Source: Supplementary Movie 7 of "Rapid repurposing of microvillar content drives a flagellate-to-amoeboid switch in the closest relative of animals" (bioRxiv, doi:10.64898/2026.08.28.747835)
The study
The authors work on the choanoflagellate Salpingoeca rosetta, a unicellular relative of animals. Its swimming form has an ovoid cell body with one apical flagellum and a collar of actin-filled microvilli. Earlier work showed that squeezing these cells into a thin space makes them switch to an amoeboid form; the authors ask how the switch is triggered and what happens to the cytoskeleton.

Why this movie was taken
It tests whether raising intracellular calcium with the drug ionomycin, instead of confining the cells, affects myosin II. The cells express MRLC-mTFP, a fluorescently tagged myosin light chain that reports where myosin II is. Left panel: transmitted light. Right panel: MRLC-mTFP fluorescence, shown inverted, so darker means more signal. An "Ionomycin added" label appears on the left panel. The dose in this movie is not stated (75 µM was the study's optimum). The printed clock runs from 00:00 to 01:28 (read as min:sec), about 1 s per frame. Scale bar 10 µm.

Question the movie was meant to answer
Does the distribution of myosin II, or the look of the cells, change after ionomycin is added, and if so when and where?

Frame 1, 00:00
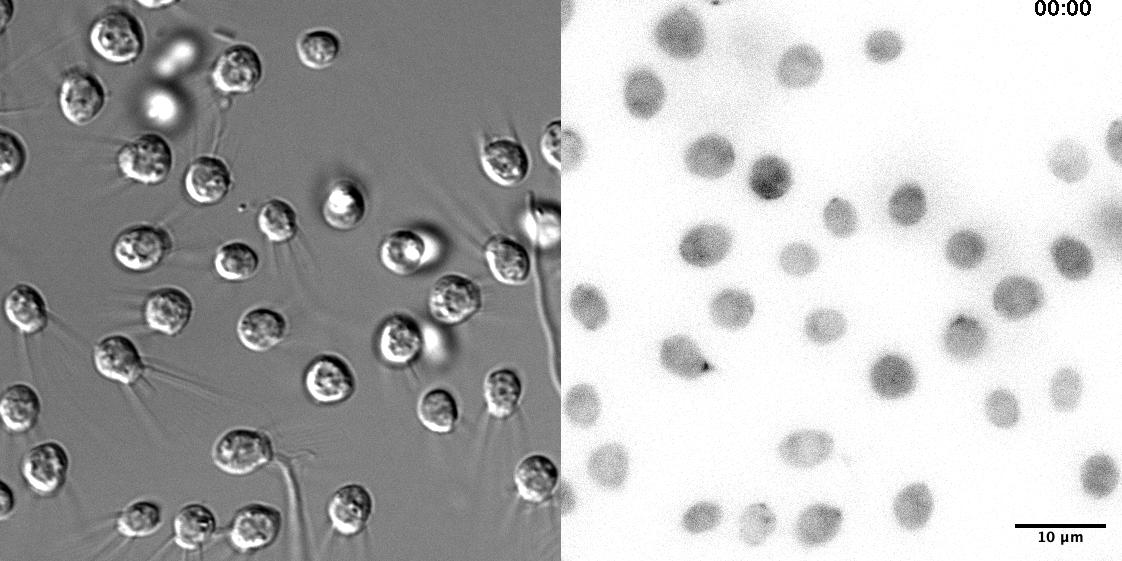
These are single-celled choanoflagellates in their swimming form: each ovoid cell carries an apical flagellum, which drives swimming and draws water toward a collar of actin-filled microvilli that traps bacteria. Beneath the membrane, actin and myosin II can form a contractile cortex. In animal cells, calcium can promote contraction through calmodulin and myosin light chain kinase, which phosphorylates the regulatory light chain and favours myosin II filament assembly and force generation; whether calcium acts this way here is open. Ionomycin carries calcium across membranes, so it tests whether a calcium rise can redistribute myosin II without squeezing the cells.

The cells appear to be at rest, with no addition label yet. Their bodies are smooth and round to ovoid, without blebs, and many still hold long, straight microvilli spreading from one pole. MRLC-mTFP fills most cell bodies rather evenly, with no continuous cortical rim, so most of the tagged light chain is probably cytosolic and not concentrated in cortical filaments, although widefield blur could hide a thin layer. Cells differ in overall signal, probably through expression level. A few already hold small foci, including one at the collar pole of its cell, so later foci must be judged against this baseline.

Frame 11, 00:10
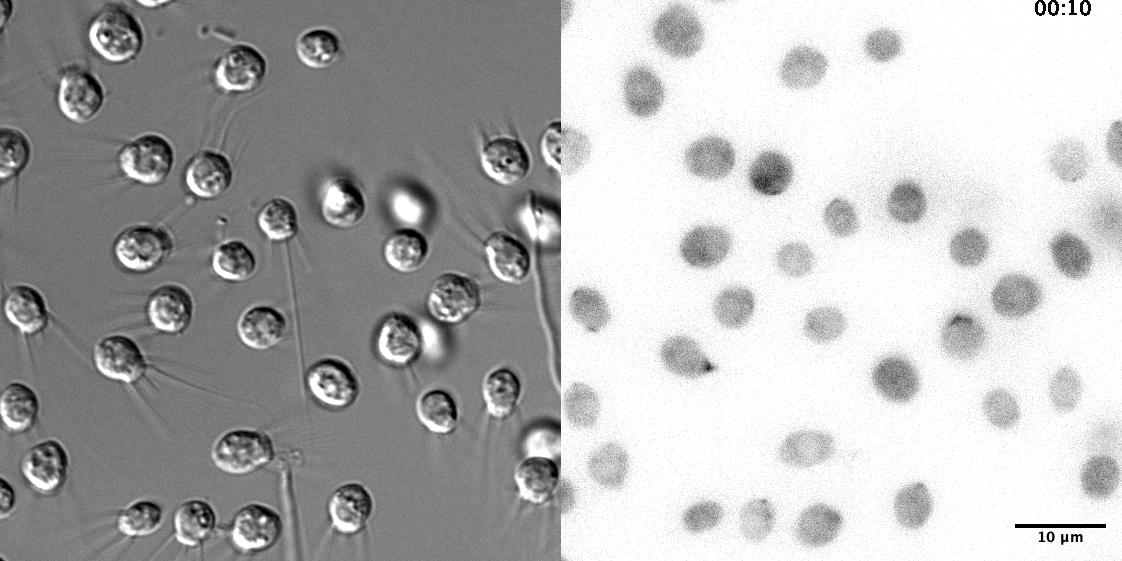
The cells are still in their resting flagellate state, and these ten seconds, with no addition label yet, extend the baseline. Their bodies stay smooth and rounded without blebs, and many collars remain extended, so nothing suggests a contracting cortex. MRLC-mTFP remains mostly diffuse. The strong focus at one collar pole and the small cap in another cell persist throughout, so they are probably stable local myosin accumulations that predate treatment; later ones need comparing with these.

The clearest activity is flagellar. One cell's long flagellum, emerging at its collar pole, is curved at first, then swings and straightens, while its body hardly moves and its MRLC-mTFP signal does not change. Dynein sliding the axonemal microtubules probably drives this bending, independently of cortical myosin II. The flagellum is sharp in most frames, suggesting slow or intermittent movement, but one frame per second cannot resolve a beat. Neighbours' small shifts probably reflect swimming or flow.

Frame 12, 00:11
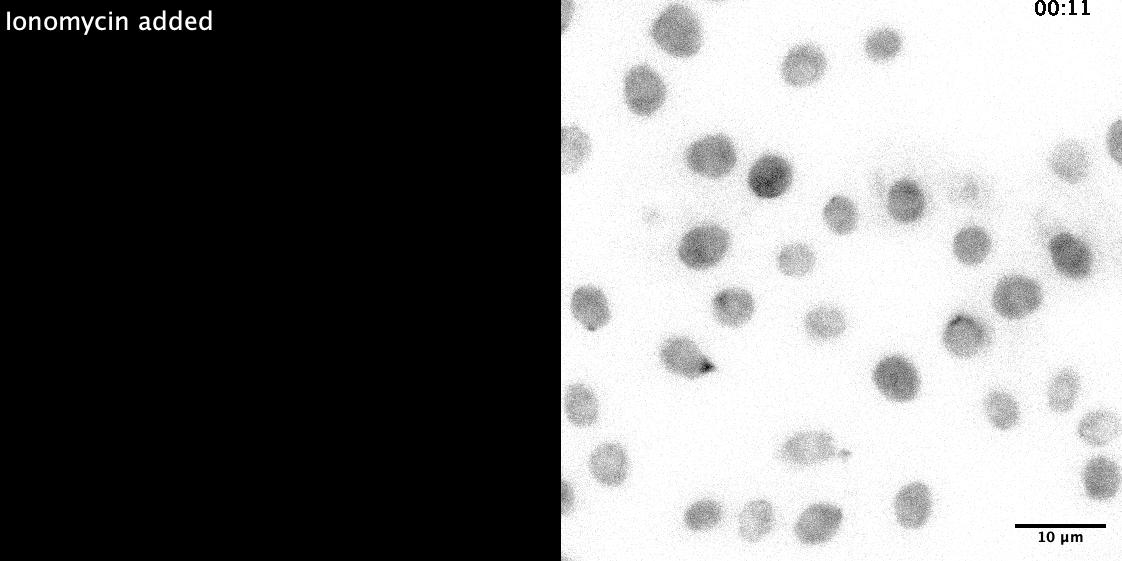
Ionomycin has now reached the medium according to the label, but the cells show no clear myosin II response yet. MRLC-mTFP is still mostly diffuse in the cell bodies, with no continuous cortical rim, and the fluorescent outlines stay rounded. The strong collar-pole focus and the small cap in another cell are both still there, so they cannot be credited to the drug. One or two cells show slightly clearer local spots, but the whole field also looks crisper and grainier, so a small focus shift could explain them.

This lack of change is expected so early. Ionomycin must mix through the medium and enter membranes before it can carry calcium into the cytosol, and any calcium-dependent myosin activation would come after that. The transmitted-light view is blank here, so collars, flagella and fine blebs cannot be judged. This frame is best treated as the starting point for the treatment.

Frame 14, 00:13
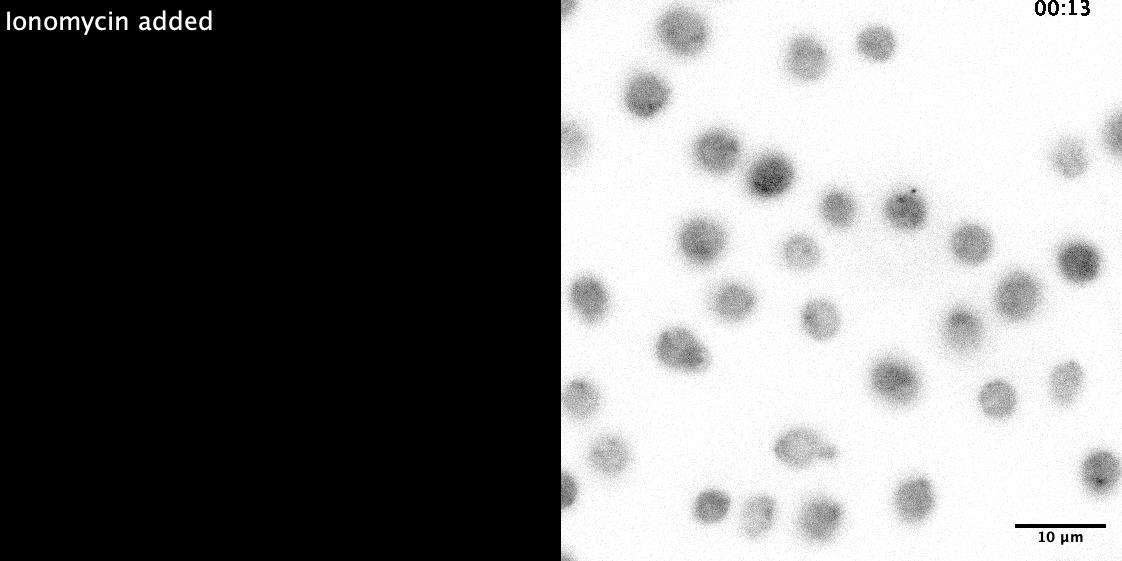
The cells still show no myosin II response that can be credited to ionomycin, about two seconds after the label appeared. At 00:12 MRLC-mTFP remains largely diffuse, although the pre-existing cap in one cell reads as a clearer arc and a neighbour's spot is a little stronger. By 00:13 the strong collar-pole focus and that cap have faded or blurred, while small puncta appear at the edge of another cell.

Losses and gains within one second, together with softer outlines and small displacements across the field, fit a change of focal plane, probably because adding the drug disturbed the medium. The older accumulations have therefore probably moved out of focus rather than disassembled, and the new puncta may have been there before. Several bodies also look rounder, but tilting or a different optical section could explain this without contraction. No continuous cortical myosin rim or clear bleb is visible, and collars remain unassessable.

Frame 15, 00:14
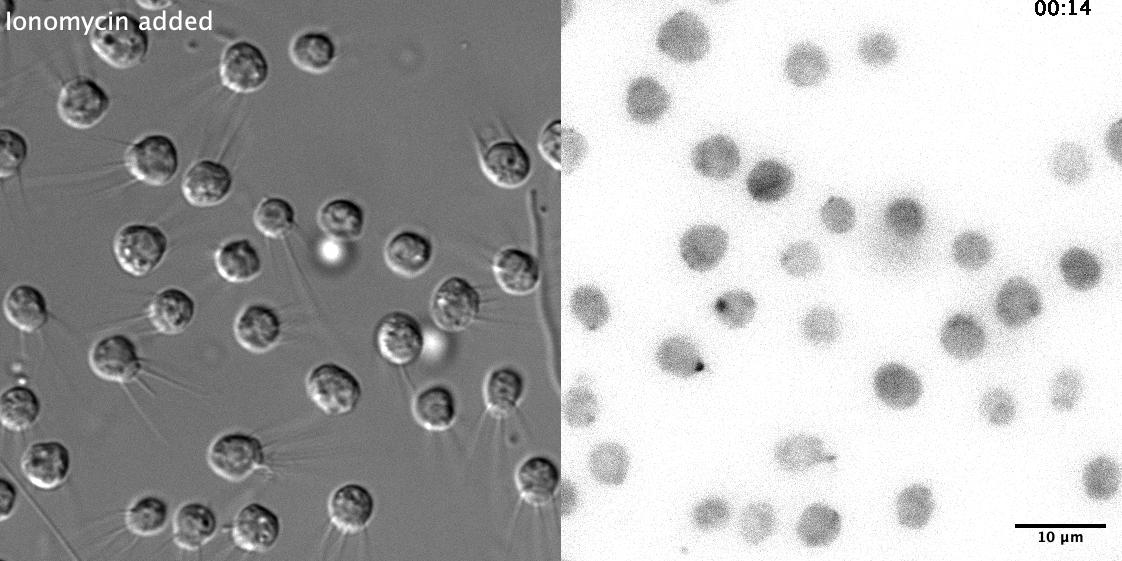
The cells still look like flagellates three seconds after the addition label, but two of them carry MRLC-mTFP accumulations at the collar that were not visible before treatment. With transmitted light back, the bodies are smooth and rounded without clear blebs, and many keep long, straight microvilli, so the actin-filled collars have not collapsed or retracted. If calcium has begun to rise, it has not yet reshaped the cortex; this movie does not report calcium itself.

The strong focus at one collar pole is sharp again, and the curved cap in another cell is only partly back. This supports the earlier reading that focus, not myosin disassembly, removed them at 00:13.

One neighbour now has a bright spot near its collar base. It was absent through 00:10, appeared at 00:11–00:12 and has returned after the blurred frame. Another cell has a curled process beside its collar: the process itself predates the drug, but the MRLC-mTFP inside it is only now becoming visible. Both could be early, local myosin responses, or structures brought into view by the change of focal plane during addition. Elsewhere the light chain remains diffuse, with no cortical rim.

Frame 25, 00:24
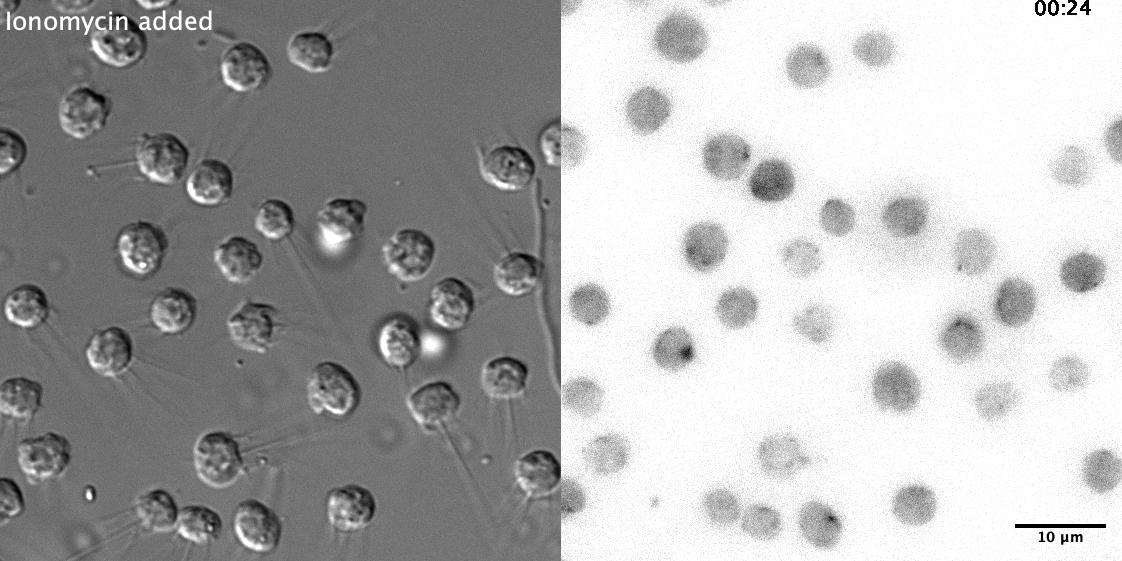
The cells begin to change shape, their first clear response after ionomycin. Most bodies are still smooth at 00:17, but a few roughen by 00:19, and by 00:24 several carry rounded lobes resembling early blebs. The timing and spread across separate cells fit a drug effect. Calcium probably raises cortical tension or weakens membrane-cortex attachment, letting cytoplasm push the membrane outward; osmotic swelling or membrane damage could also contribute.

Collars persist in many cells, but in one lobed cell the microvilli draw together into a narrow bundle, while a neighbour's tapered collar end rounds up.

Myosin II changes locally and, in places, briefly. The MRLC-mTFP in the curled process beside one collar brightens strongly at 00:15–00:18 and is gone by 00:24, while a neighbour's spot near its collar base fades by 00:20. The strong collar-pole focus broadens and now lies within the rounded body outline. The curved cap in another cell remains. Small foci rise from five or six in the whole field before treatment to about ten, spread over nine or ten cells. No continuous cortical rim forms, and several lobed cells show no obvious enrichment, so visible myosin accumulation does not precede lobing in every cell.

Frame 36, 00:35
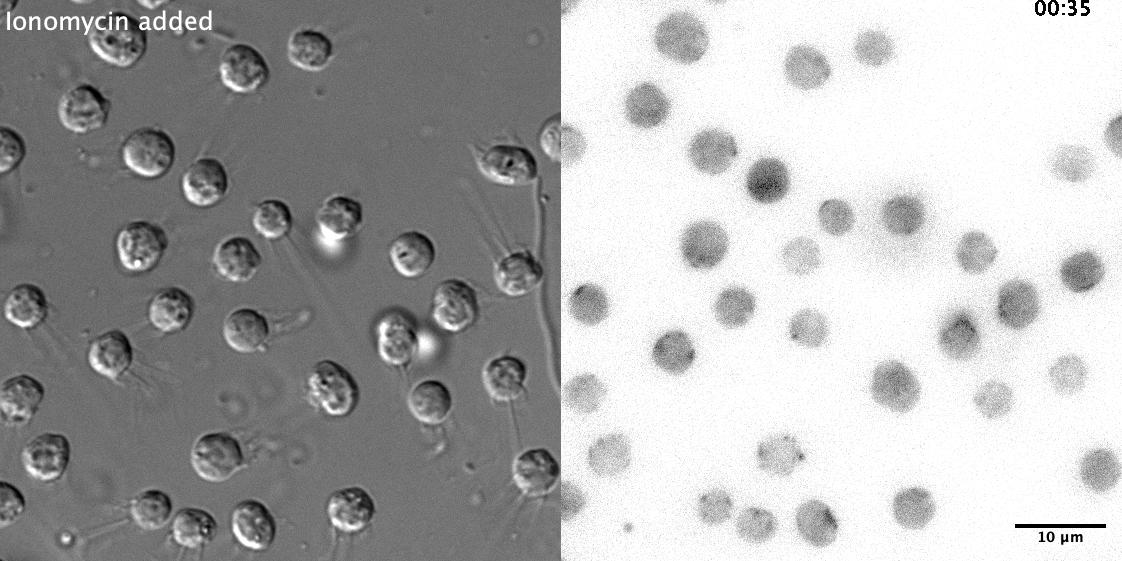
Several cells withdraw or smooth over their lobes and round up, so the lobing was a transient phase rather than steady blebbing. Lobes are most pronounced around 00:26–00:28, and by 00:31–00:35 many of those bodies are smooth. Two of them look smaller, which argues against simple swelling there and fits cortical contraction, though tilting could contribute.

Collars fail unevenly. In several rounding cells, straight microvilli give way to curled, wavy or blurred remnants beside the body, while other cells keep long, straight ones. Calcium-activated severing of the microvillar actin cores, for instance by gelsolin-family proteins, or resorption of the cores into the body could remove their stiffness; both are guesses.

Myosin II now condenses at the edge of cells that have just rounded. One cell that loses its lobes by about 00:30 gains several MRLC-mTFP foci around its periphery, and a small cell that lobed at 00:23–00:27 gains edge foci from 00:31. Neither was obviously enriched while lobed, which suggests that myosin assembles as the cell rounds. Another rounded cell gains a sharp edge focus opposite its collar from about 00:28. By contrast, the pre-existing collar-pole focus weakens to an edge spot. The foci are discrete, with no continuous rim.

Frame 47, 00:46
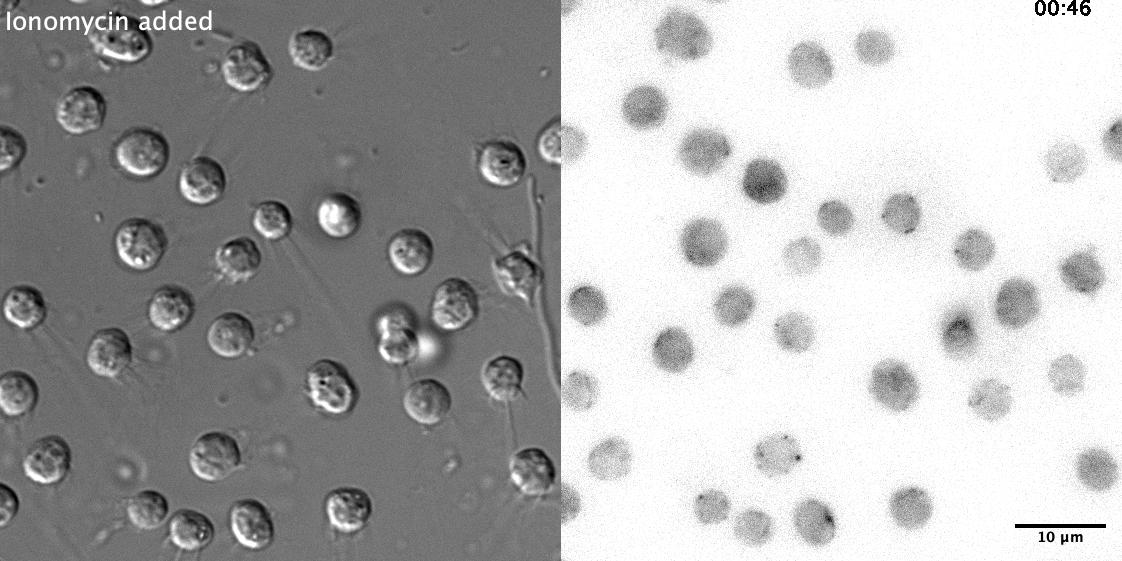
The cells pass through the shape change asynchronously, and several assemble myosin II foci as they round. One strongly lobed cell draws in its lobes between 00:37 and 00:42; its MRLC-mTFP is diffuse while lobed, but about three sharp edge foci stand out from 00:41 and persist. A cell at the border of the group becomes jagged at 00:38, is a smooth sphere by 00:40, and then shows edge foci and short streaks. This sequence fits myosin condensing into cortical filaments as the cortex contracts, although a small change in cell height could help bring foci into view.

A cell with a tapered collar end turns irregular by 00:42 and round by 00:46. Meanwhile, a smooth neighbour becomes angular and pointed from about 00:44, and another grows a fringe of small protrusions. Cells probably differ in when calcium rises or in cortical state.

Detached-looking collar remnants beside two rounded cells become beaded and fragmented, consistent with microvilli losing their actin support and perhaps vesiculating, while other collars stay long and straight.

Across the field, lasting foci now number about 16 in a dozen of the 33 cells, nearly all at cell edges. In one of two overlapping cells the dark internal arc condenses into a compact focus, though overlap complicates this. There is still no continuous rim.

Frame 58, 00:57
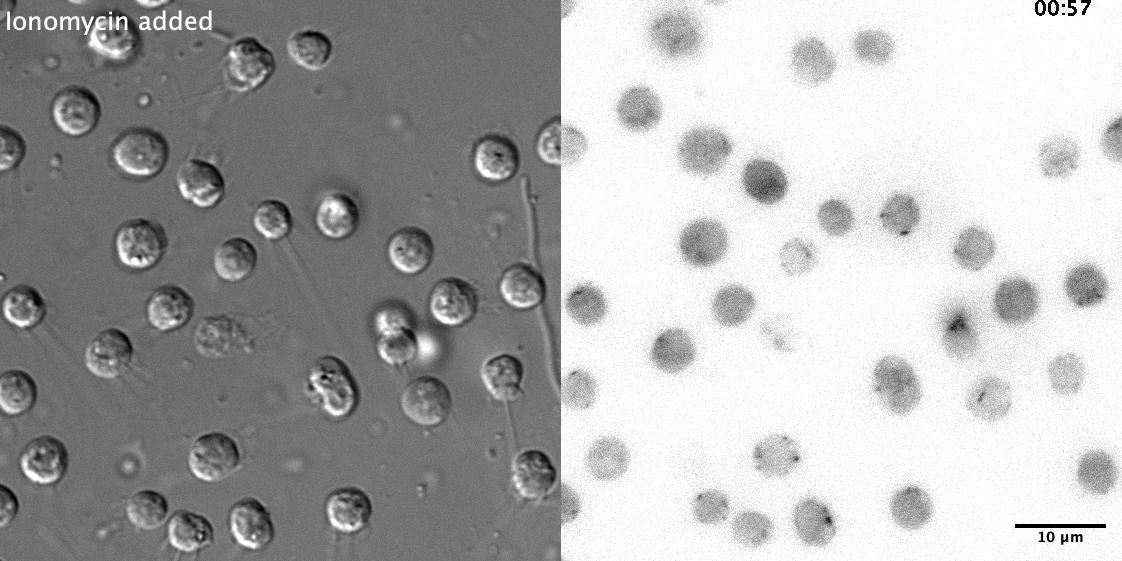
One cell ruptures, so ionomycin is now damaging membranes as well as deforming cells. This cell, already rounded beside its beaded collar remnants, flattens from about 00:50. It loses more than half of its MRLC-mTFP within about two seconds at 00:54–00:56 and is a grainy ghost by 00:57, with only faint patches left. The probable cause is swelling after loss of ion balance, then escape of soluble protein. The rapid loss supports a mostly cytosolic light chain, while the remaining patches may be bound to cytoskeleton. A second rounded cell also enlarges, so rounding does not always mean contraction.

Elsewhere the transient lobing continues cell by cell. The angular cell and the fringed cell are both smooth and round by about 00:50–00:52, while another cell lobes strongly from 00:52.

Myosin II condenses into bars as well as foci. As the fringed cell rounds at 00:49–00:50, a short MRLC-mTFP bar and small edge spots appear within about two seconds. Its total signal changes little overall, which favours local assembly over loss of a masking cytosolic pool. In the enlarging cell, which rounded earlier, a faint internal band sharpens into a bar over the same interval. Several edge foci persist in other cells, still without a continuous rim.

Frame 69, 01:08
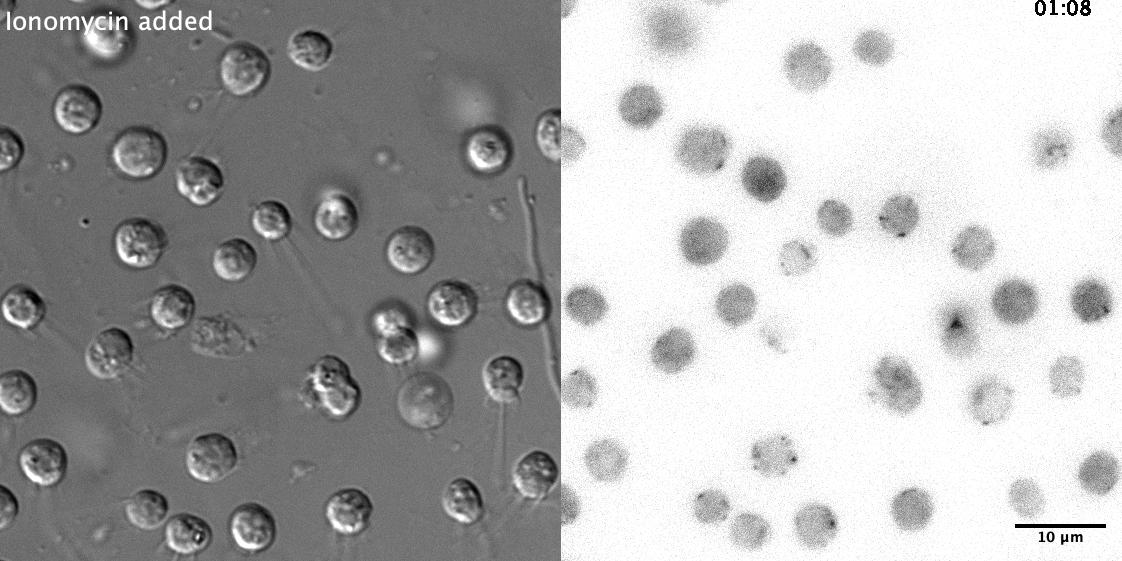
Membrane damage is probably spreading to a second cell while others finish rounding. The enlarging cell, which lobed and rounded early, becomes a pale, smooth sphere with little internal texture by 01:08. Its outline has grown about 1.5-fold in area since 00:40, but its total MRLC-mTFP has not fallen, so most of the paling is dilution as the cell takes up water, not leakage. Its internal myosin bar is sharpest near 01:00–01:02 and fades by 01:08, while an edge focus grows from about 01:02; myosin may relocate from one to the other, but the movie does not show a transfer.

The formerly fringed cell does not swell. It stays small and round and keeps its MRLC-mTFP bar and edge spots, so this assembly outlasts the shape change.

The cell that lobed at 00:52 becomes smooth and round between 01:06 and 01:08, still with collar remnants, so the transient deformation continues. Meanwhile, an already indented cell becomes deeply lobed from about 01:01 and extends small protrusions containing MRLC-mTFP, consistent with blebbing through a weakened cortex.

Edge foci persist in many cells and one large rounded cell gains another by 01:08. About 19 lasting foci are spread over 14 cells, so condensation is widespread though still discrete.

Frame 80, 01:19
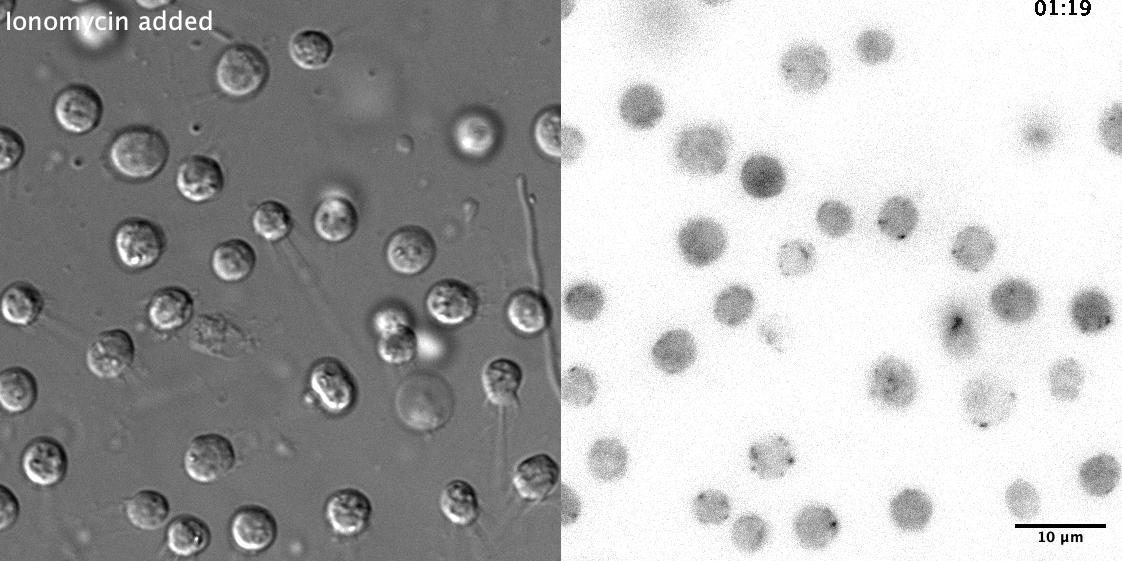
The most strongly lobed cell now recovers: its deep furrow and small protrusions persist until about 01:15, then it draws in to a smooth ovoid by 01:17–01:19, leaving one small bleb or vesicle at its side. MRLC-mTFP follows this compaction, with a small internal focus but no continuous rim. A cortex that reassembles and contracts beneath blebs could pull them back, the mechanism proposed for other blebbing cells (PMC4632591), although rising internal pressure could also smooth the outline.

The pale cell keeps swelling and losing contrast. Its MRLC-mTFP becomes fainter per unit area, yet the total falls by no more than several percent, so dilution still explains most of the paling and any leak is slow. Its edge focus strengthens against this fading background, so bound or assembled myosin stays, and may still be gathering, at the cell edge.

The edge focus I noted in one large rounded cell is gone by 01:19 as that cell enlarges slightly, so it was short-lived or turned out of focus. In most other cells the foci last: about 24 are now spread over 15 of the 33 cells, mostly at the periphery. The formerly fringed cell keeps its bar. Some collars remain straight, so the response still varies between cells.

